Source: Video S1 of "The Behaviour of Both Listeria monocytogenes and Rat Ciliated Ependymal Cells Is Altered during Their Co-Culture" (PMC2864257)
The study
The authors grow ciliated ependymal cells, the cells that line the brain ventricles, from the brains of newborn (1 to 2 day old) Wistar rats. At about two weeks in culture they incubate them with different strains of the bacterium Listeria monocytogenes, and use high-speed video to measure ciliary beat frequency and ciliary beat amplitude (the distance travelled by the cilium tip in each beat).

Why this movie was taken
It is the negative control. The cells were kept for three hours in tissue culture medium 199 alone, with no bacteria added. It is a single panel of transmitted-light microscopy through a 32x objective, in greyscale, with no fluorescent marker. The cells were kept at about 37°C. Recording was at 500 frames per second and playback is slowed; the paper does not say whether every recorded frame is in the file. No clock or scale bar is printed, and the paper does not label individual structures in the frames.

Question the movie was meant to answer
Without bacteria, how do the cilia on these cells move, and how far does each tip travel per beat?

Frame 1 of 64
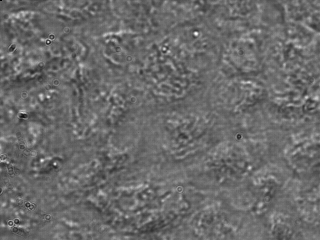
Ependymal cells form the ciliated lining of the brain ventricles, and each mature cell carries a tuft of motile cilia on its apical surface. From other work, each cilium is built on a 9+2 microtubule axoneme, in which ATP-driven dynein arms slide neighbouring doublets. Because the doublets are tethered, sliding becomes bending, and repeated beats move cerebrospinal fluid along the ventricle wall. Healthy rat ependymal cilia near 37°C typically beat at tens of cycles per second, so a beat should span roughly a dozen or more frames at 500 per second, if all were kept. The study asks whether Listeria changes how often cilia beat or how far their tips travel; these cells, three hours in medium alone, provide the baseline.

The culture appears to have differentiated and kept its cilia: patches of fine, short, wavy lines, probably tufts seen from above, are scattered across the layer. Smoother areas between them are probably bare apical membrane or non-ciliated cells. Differing line orientations from patch to patch could reflect uneven alignment between cells or different beat phases. The small round ringed bodies are probably debris or vesicles, since no bacteria were added. One frame cannot show beating, so frequency and amplitude remain open.

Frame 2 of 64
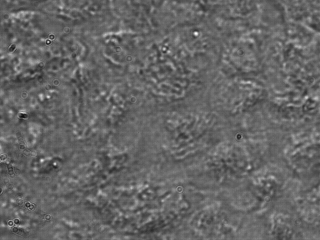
The cilia are beating: within a single frame step, tufts change shape while the cells beneath them hold still. The clearest case is a small tuft toward the lower right, where shafts that reached past its lower rim are sweeping inward over the cell. The compact bright spots below the rim give way to oblique streaks, while a bright spot inside the tuft moves closer to its wavy upper edge. These spots are probably shafts or overlapping tips seen nearly end-on, which tilt and shift as dynein-driven sliding bends the axonemes. Neighbouring tufts change less, which fits cells at different beat phases, though some cilia may simply be slower or out of focus. If no frames were dropped, this step took 2 ms, a small part of a beat. Whether it belongs to the power or the recovery stroke, and how far the tips travel, cannot yet be read.

The ringed bodies, including one overlying this tuft, stay fixed beside moving cilia, so they are more likely stuck particles or dirt in the light path than the free debris or vesicles I suggested earlier.

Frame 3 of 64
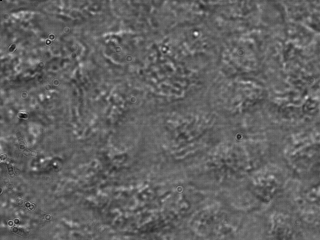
The cilia of the small tuft keep swinging. The oblique streaks that reached past its lower edge one frame ago are gone, leaving a dark, sharper rim, and a bright spot inside the tuft has faded while a short slanted streak stands out on its right side. The cilia that lay flattened outward have probably swept back over the cell or lifted out of focus, as dynein activity shifts which doublets slide and the bend moves along each axoneme. The bright upper edge stays in place and only changes in detail, so it may mark cilia near their anchored bases.

Other cells are active too: a bright point on the tuft just up and to the left dims and smears, probably a cilium tilting away from end-on, while spots brighten in a tuft at the right border. The ridged tuft near the centre barely changes, consistent with separate phases or speeds. Return of the streaks would give a beat period; one disappearance cannot tell power stroke from recovery.

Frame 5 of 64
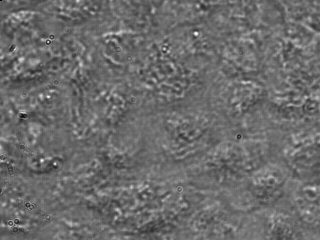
The cilia of the small tuft move on to another part of the beat: the dark, sharp lower rim dissolves, the slanted streak on the right side disappears, and a bright arc around a dark spot forms at the upper edge. Dynein-driven bending has probably carried the shafts away from the rim, leaving the fixed ringed body there easier to see. Since the upper edge also changes in detail, it probably includes some moving shafts as well as the anchored bases I proposed earlier.

At the right border another tuft trades separate spots for a short bright bar, as if its cilia tipped from end-on to side-on; it is now the most active of these tufts. The central ridged tuft, nearly still before, now loses its outer streaks on one side, so its cilia are motile too.

Change is shared between both frame steps rather than bunched in one. The small tuft slows a little while the central and right-border tufts speed up, which fits cells at separate beat phases. The whole field also brightens here, but that is a ripple in the lamp and not a ciliary event. No tuft has clearly completed a cycle.

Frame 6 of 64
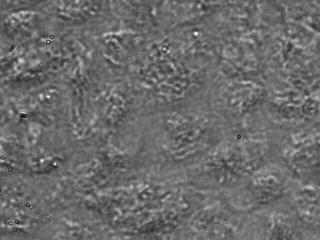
The cilia of the small tuft slow down, probably near a turning point of the beat, where one stroke ends and dynein activity shifts to the doublets that bend the shaft the other way. This is the tuft's smallest change so far: the bright arc that closed around a dark spot opens into a wavy line along the upper edge, and short dark streaks remain beside the fixed ringed body at the lower rim. The new streaks are not clearly the earlier oblique ones returning, so they do not yet mark a full beat.

Other cells are moving faster at the same moment. The central tuft begins to rearrange its inner shafts, the tuft just up and to the left of the small one gains dark, radiating streaks as if its cilia were splaying or tipping over, and the bar in the right-border tuft becomes a thicker, arched cap. On the left side of the culture the upper ciliated patch and the long curved band also change strongly, one bright spot in the band stretching into a streak, while the fine lines below it hold still. Those lines may be immotile cilia, cilia near a turning point, or non-ciliary cell edges.

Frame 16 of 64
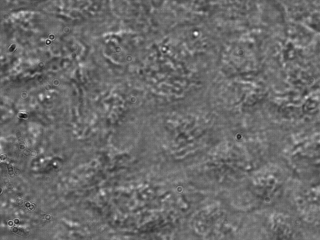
The cilia of the small tuft complete a beat and return to shapes already seen. The shafts drifted outward over several frames until a dark edge lay beyond the ringed body. They then swept back over the cell in about four frames, into the compact, spotted tuft with a slanted streak at the right side. Frame 16 closely resembles frame 4, so one beat takes about 12 frames.

Other cells keep their own rhythm. The neighbour just up and to the left regains, at frame 15, the bright point it carried at frame 1, a beat of about 14 frames. In the central tuft the inner shafts gathered into a ring around a dark centre and opened again, and its pattern repeats about 13 frames after frame 3; the outer ridges along its lower side stay fixed and are probably not beating shafts.

The lamp's brightness ripple repeats every five frames, as a 100-per-second mains ripple would if every recorded frame was kept. The three cells then beat at about 42, 36 and 38 times per second, in line with 36 to 38 reported for rat ependymal cilia at 37°C (PMC3555703). Without a scale, tip travel stays unmeasured. The cells hold position and look unchanged, as expected in medium alone.

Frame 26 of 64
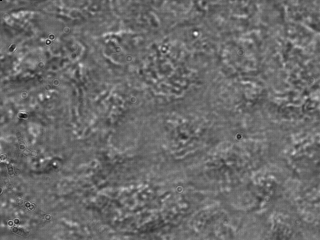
The cilia keep beating vigorously, and the tufts cycle through shapes already seen with no sign of slowing or loss, as expected of a healthy lining in medium alone. In the small tuft, shafts first drifted outward, ending as a dark edge and a broken bright arc beyond the ringed body. The arc faded, streaks ran inward beside the ringed body, and the shafts are now sweeping back into a spotted cluster with one streak still projecting. This matches frames 2 and 14, so the beat again takes 12 frames, or 24 ms if every frame was kept. The inward sweep brought the tuft's fastest change, as it did one beat earlier. Dynein-driven bending therefore probably swings the shafts back faster than out, though which stroke is power or recovery stays unclear.

The tuft just up and to the left now lays parallel streaks past its edge, with bright spots at their ends that are probably tips, the feature needed for measuring amplitude. A similar reach appeared about 14 frames earlier. The central tuft again closed its inner shafts into a ring around a dark centre and has begun to open.

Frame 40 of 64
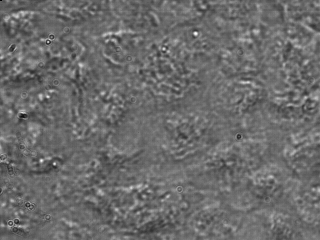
The cilia keep a steady beat, and the lining looks the same: no tuft has stopped, thinned or moved, as expected for cells in medium alone. In the small tuft, shafts spread to the outer rim, swept inward past the ringed body within about three frames, then gathered into a compact, spotted cluster. The quick inward sweep could be the power stroke, but a view from above cannot settle that.

The tuft just up and to the left moves to its own phase. Its radiating streaks fade, then a row of bright spots, probably tips, advances past its edge to about the same distance as at frame 26. That suggests dynein drives a similar bend each time, giving a repeatable though unmeasured amplitude.

The small tuft again repeats after 12 frames and its neighbour after 14, about 42 and 36 beats per second if every frame was kept. Each cell has now held its own interval over repeated beats, so the difference is probably real cell-to-cell variation. The two tufts therefore drift in and out of phase, which suggests that the fluid between them couples their beats only weakly.

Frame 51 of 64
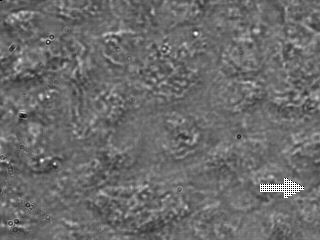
The cilia keep beating across the lining, and the tissue state is unchanged: tufts hold their positions, none has stopped or thinned, and the cells beneath stay in place, as expected without bacteria. An arrow added by the authors now covers most of the small tuft, so only its margins can be followed. There, shafts first reach outward as streaks and a bright arc by the ringed body. A spot that is probably a tip appears beside that body, then only a dark patch remains as the shafts draw back.

The central tuft shows the bend more fully. Its inner shafts lie as short parallel streaks, then gather over several frames into a bright ring beside a dark centre, while the outer ridges along its lower side stay fixed. The same state was last seen at frame 38, so this cell's beat takes 13 frames, or about 38 per second if every frame was kept, slightly slower than the small tuft. The arrow might mark the selected tuft or its beat direction, but tip travel remains unmeasured.

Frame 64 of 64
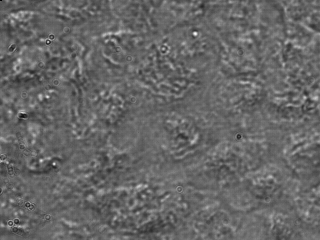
The cilia complete another beat, and each tuft returns to its own earlier shapes, as expected if dynein in an intact, ATP-supplied axoneme drives the same bend each time. In the small tuft, shafts reach outward beside the ringed body, withdraw over about three frames to leave a dark patch, then form the compact, spotted cluster, 12 frames after the matching stages of the last beat. The central tuft gathers its inner shafts back into the dark-centred ring 13 frames after frame 51.

The neighbouring tuft again projects a bright spot, probably a tip or several overlapping tips, from the side facing the small tuft for about three frames. The same spot stood out at frames 15, 29 and 43, so its 14-frame beat is a steady, slower rhythm. If every frame was kept, these three cells beat at about 42, 38 and 36 times per second, each holding its own pace.

The authors' arrow reversed, but it pointed opposite ways at the same beat phase, so it does not track the stroke. With no bacteria, the cilia keep beating throughout; tip travel remains unmeasured without a scale.

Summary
Ependymal cells move cerebrospinal fluid with tufts of motile cilia, in which ATP-powered dynein slides microtubule doublets and tethering turns sliding into bending (known from other work). Here tufts across the culture beat throughout, while the cells beneath hold position and no tuft visibly stops or thins. The 64 frames last about 126 ms if every recorded frame was kept. The lamp's brightness ripple supports that: it repeats every 5.0 frames without a break, as a 100-per-second mains ripple would at 500 frames per second.

In the small tuft, the same bright event recurs at frames 3, 15, 27 and 39, giving 12 frames, or 24 ms, per beat. The compact state also recurs at frames 16, 40 and 64, two beats apart each time. Within a beat, shafts drift out past the fixed ringed body, sweep inward and gather, then bend outward again. The central tuft takes 13 frames and the neighbour just up and to the left of the small tuft 14, each repeating steadily to the end. The authors' arrow hides much of the small tuft from frame 45 to 63.

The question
The movie answers this partly. Without bacteria, the cilia beat rhythmically back and forth, each cell at its own rate and phase: about 42, 38 and 36 beats per second in the three clearest tufts, close to the 36 to 38 reported for rat ependymal cilia at 37°C (PMC3555703). Other patches repeat less clearly, every 17 to 21 frames, or about 24 to 29 per second. These rates assume no dropped frames. Keeping one frame in four would give the same lamp ripple but about 10 beats per second, far below published values.

Tip travel is not answered. There is no scale bar, the view from above flattens the three-dimensional stroke, and overlapping shafts prevent following one tip through a beat. Similar outward reach at frames 26 and 40 in the neighbouring tuft, one 14-frame beat apart, suggests a repeatable amplitude, but gives no distance. The movie alone cannot show that three hours changed nothing, because there is no earlier recording.

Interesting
1. The small tuft's two strokes may be unequal. Its fastest change comes during the inward sweep in each beat, near frames 13 to 14, 25 to 26 and 37 to 38, about 40% more per frame than at the peak of the outward drift. Inward could be the power stroke, but spots may be different shafts or focus changes. Confidence that the asymmetry is real is moderate, and that inward is the power stroke low; side-view imaging with tracer beads would test it.

2. Neighbouring cells beat independently. The small tuft is compact at frames 16, 40 and 64, yet the central tuft has opened out at 16 and is ringed around a dark centre at 64, because it falls one frame behind on every beat. Different steady periods in adjacent cells suggest weak coupling through the fluid. Confidence is fairly high for the different rates and moderate for weak coupling; longer recordings, repeated in more viscous medium, would test it.

3. Fine lines on the left side show no clear beat, although the curved band above them beats every 14 frames. They could be immotile cilia or non-ciliary cell edges. Confidence is low; live imaging followed by acetylated tubulin staining of the same cells would separate these.

